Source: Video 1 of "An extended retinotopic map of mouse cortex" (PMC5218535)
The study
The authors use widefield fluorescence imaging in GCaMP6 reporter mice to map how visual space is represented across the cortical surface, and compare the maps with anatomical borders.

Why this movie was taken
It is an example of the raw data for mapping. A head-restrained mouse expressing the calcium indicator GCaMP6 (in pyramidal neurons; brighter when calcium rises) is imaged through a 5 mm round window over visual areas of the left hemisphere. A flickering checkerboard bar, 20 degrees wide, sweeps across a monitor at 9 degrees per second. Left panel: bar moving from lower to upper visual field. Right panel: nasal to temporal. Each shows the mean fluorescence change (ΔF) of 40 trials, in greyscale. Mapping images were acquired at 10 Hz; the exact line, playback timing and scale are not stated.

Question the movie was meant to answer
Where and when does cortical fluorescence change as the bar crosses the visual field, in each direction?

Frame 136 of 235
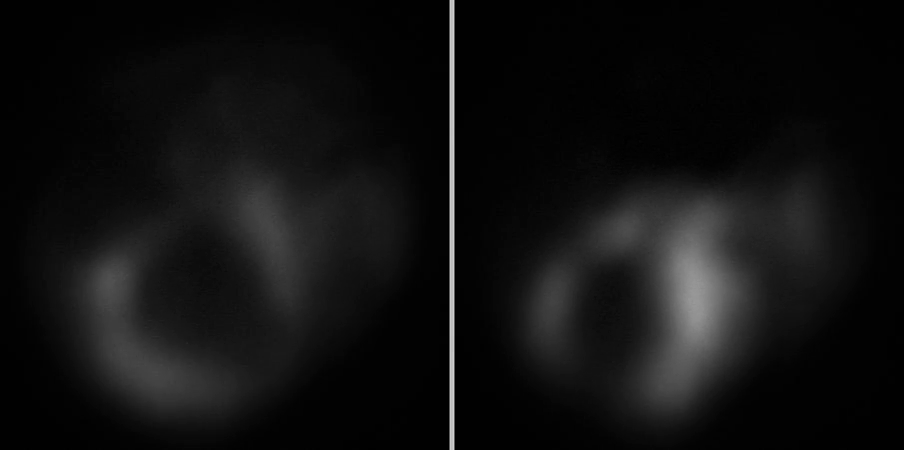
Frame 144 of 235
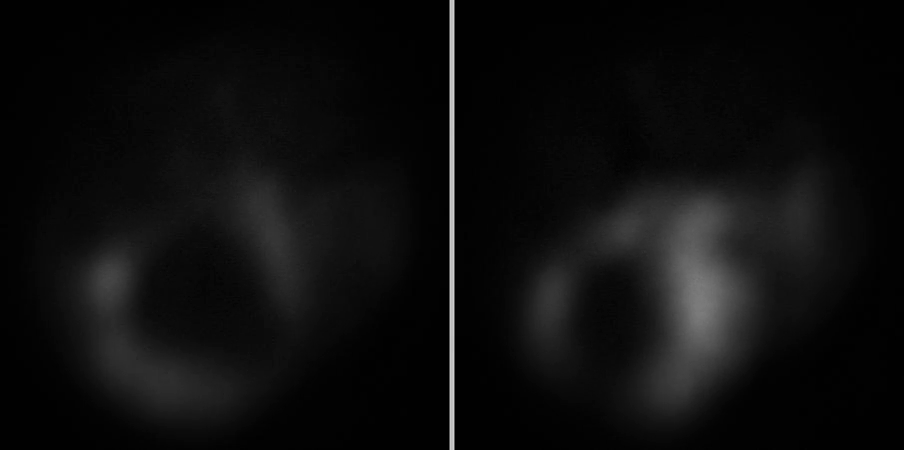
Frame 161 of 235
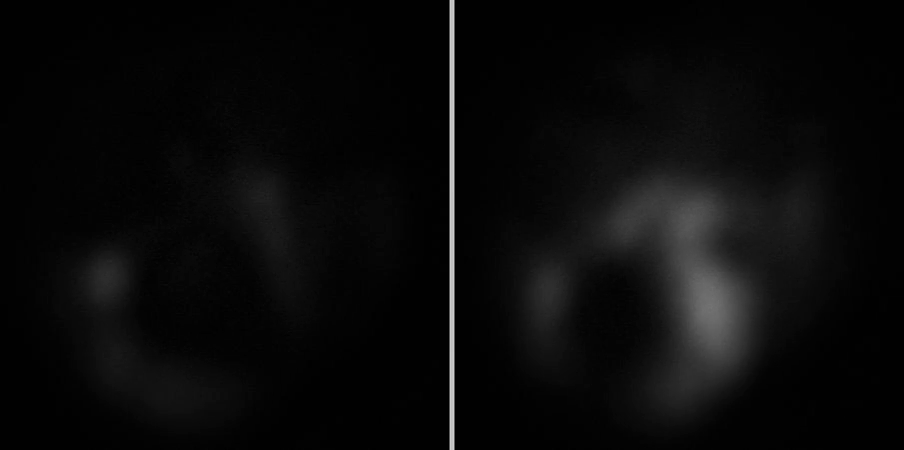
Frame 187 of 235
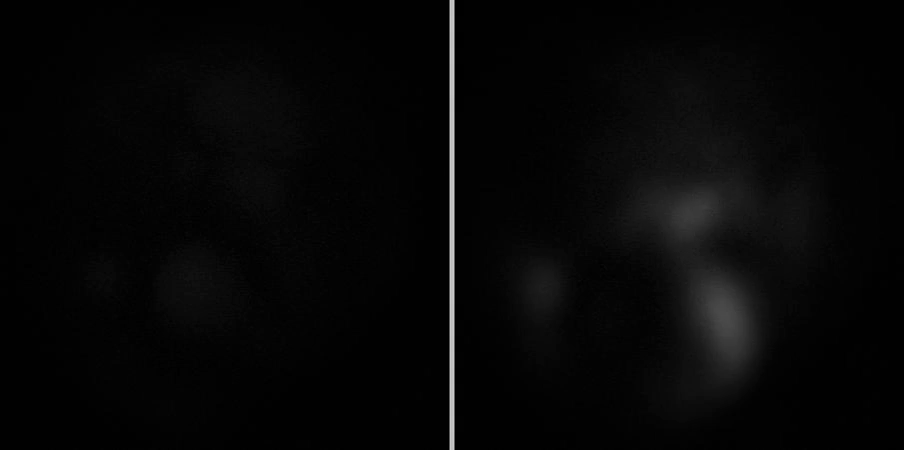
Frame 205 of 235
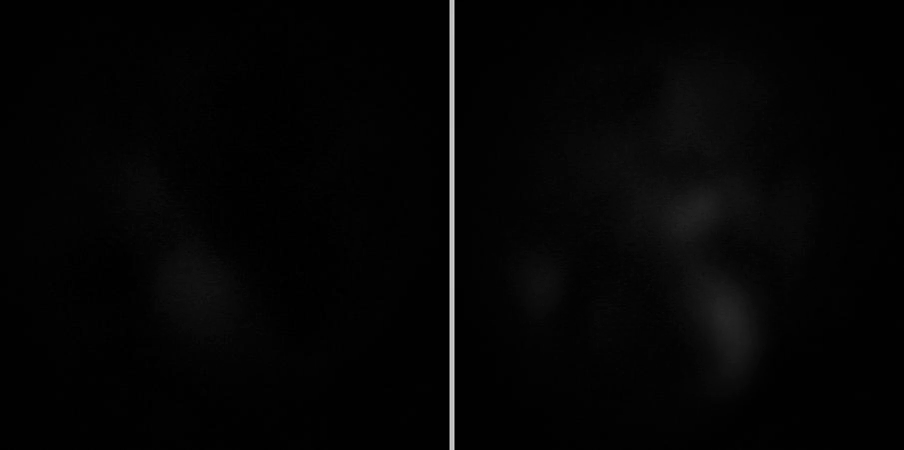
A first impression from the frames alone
One small population may be among the last to fade in both orthogonal sweeps. Seen: a compact focus remains at the upper end of the vertical crescent (136-174) after the rest has nearly gone. A compact focus at almost the same position within its panel survives from the horizontal arc (about 148-208). The notes treat them separately; if the panels are aligned, they are probably the same cortex. Inference: a small area or map corner whose receptive fields lie high and temporal would be reached late in both sweeps. Alternatively these cells integrate longer, or calcium or indicator clears more slowly there. The horizontal focus is left over from an arc that peaked much earlier, so prolonged response or slow decay is a real rival to late drive.

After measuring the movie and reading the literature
A small late-lit patch maps upper, outer vision
In one averaged recording, a small patch at the side edge of mouse visual cortex fades late in two bar sweeps, most likely because it views the upper, outer visual field, as the paper's own maps already show.

The tests that would settle the cause cannot be run here: there is no reversed sweep, no local receptive-field map and no second animal. What follows rests on one averaged recording and two sweeps.

A compact focus at the lateral edge of visual cortex stays lit late in 2 of 2 sweeps. The panels align to a few pixels using structure away from this rim. The two late peaks lie about 20 pixels apart, in adjacent, overlapping cortex rather than one spot. The focus is nearly the last place to fade in the upward sweep (0.3% of active pixels later), but in the temporal sweep temporal V1 and AM outlast it (13% later).

The simplest account is retinotopic. The paper's example maps give this place a high altitude and a temporal-azimuth island, and a supplement draws the azimuth spot just lateral to the altitude spot, as in the movie. Mean maps show small upper-temporal islands at the AL edge and LI/LM border, although the text describes AL as nasally biased. These maps average opposite directions to cancel delay. The focus also drifts laterally as the bar moves. Posterior upper-temporal cortex is late in both sweeps as well, so the focus is not unique.

Slow clearance is disfavoured but not excluded. The stimulus movies time the bar's exit at frames 174.7 and 204.7. After exit, decay quickens in every focus pixel (76 of 76, 79 of 79) and is no slower than elsewhere. This is weaker than it looks: 1511 of 1692 and 1414 of 1414 other pixels quicken too, perhaps through a shared signal or the display floor. Subtracting the surround leaves the quickening in place.

The response is long. In the upward sweep all 98 amplitude- and peak-matched pixels are narrower, rising later and falling sooner, though they form one region. In the temporal sweep all 47 fall sooner, but only 7 rise later, so the extra duration there is one-sided. Screen geometry does not explain the lateness. Wide population receptive fields that grow away from a frontal zone are published, and light mixing probably adds to it. The cause of the duration is untested.

So the observation is real with corrections; a late, upper-temporal receptive field is the best-supported reading (about 80%). Its position is already plotted in the source. Only its measured duration is not described in what I read, and that has an ordinary candidate explanation.

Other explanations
Slow calcium or indicator clearance at the focus, about 6%. For: slow decline before bar exit; in the temporal sweep it rises later than most matched pixels (only 7 of 47 later), so the long duration there is one-sided, as slow decay would give. Against: post-exit decay is ordinary (23rd and 70th percentile), the surround-subtracted decay quickens too, the focus moves, and the upward response rises early (98 of 98 matched pixels rise later).
Shared signal or display floor faking the quick fall after exit, about 35% as a contributor. For: 1511 of 1692 and 1414 of 1414 other pixels also quicken. Against: the anterior trace rises, not falls, just after upward exit (7.1 at 174 to 11.6 at 180), and the surround-subtracted trace still quickens. This would weaken the test, not the retinotopic maps.
Screen geometry, about 3%: mid-screen stays lit to 174.7, edges to 138-143, but among late-phase pixels outside the focus half-fall is unrelated to azimuth phase (Spearman 0.006).
Light spread or mixing between areas as a contributor to breadth: over 50% (early peak plus shoulder; paper's blurring caveat).
Longer neural integration, about 6%: not separable from a wide receptive field with one sweep direction.
Eye movements: mean displacement small in the paper's 11 mice; untested here.

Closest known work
PMC5218535 (source, opened): nearest. Same cortex and position in visual space, plotted in Fig 2E-F, Fig 2 supplement 1 and Fig 9F. Left as new: only the measured long duration of the focus, in one averaged recording.
PMC8242089 (passages read): widefield population receptive fields of about 40 to over 100 degrees, smallest near 0 degrees azimuth, 20 degrees elevation, growing away from it. The upward width (92 frames, about 83 degrees) falls in this range and the temporal width (131 frames, about 118 degrees) is at or above its top; neither is corrected for bar width, indicator or mixing. This focus is not singled out in the passages read.
PMC7366664, PMC9170684, PMC7888605 (passages read): area maps; nothing found on this focus.
PMC11373856 (search listing only): timescales lengthen along the visual hierarchy; a lead.

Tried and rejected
First search box cut off the true focus; redone with local maxima. Onset-frame registration failed (r 0.13). Screen geometry rejected. My first claim that fast decay after bar exit is by itself proof of drive was narrowed: almost all other pixels also quicken. My claim of breadth on both sides holds in the upward sweep only (98 of 98 matched pixels rise later; 7 of 47 in the temporal sweep). Some post-exit fits elsewhere in the upward sweep are unreliable near the floor (5-95% range -12.8 to 9.6 s), and one temporal surround-subtracted fit failed (focusL site).

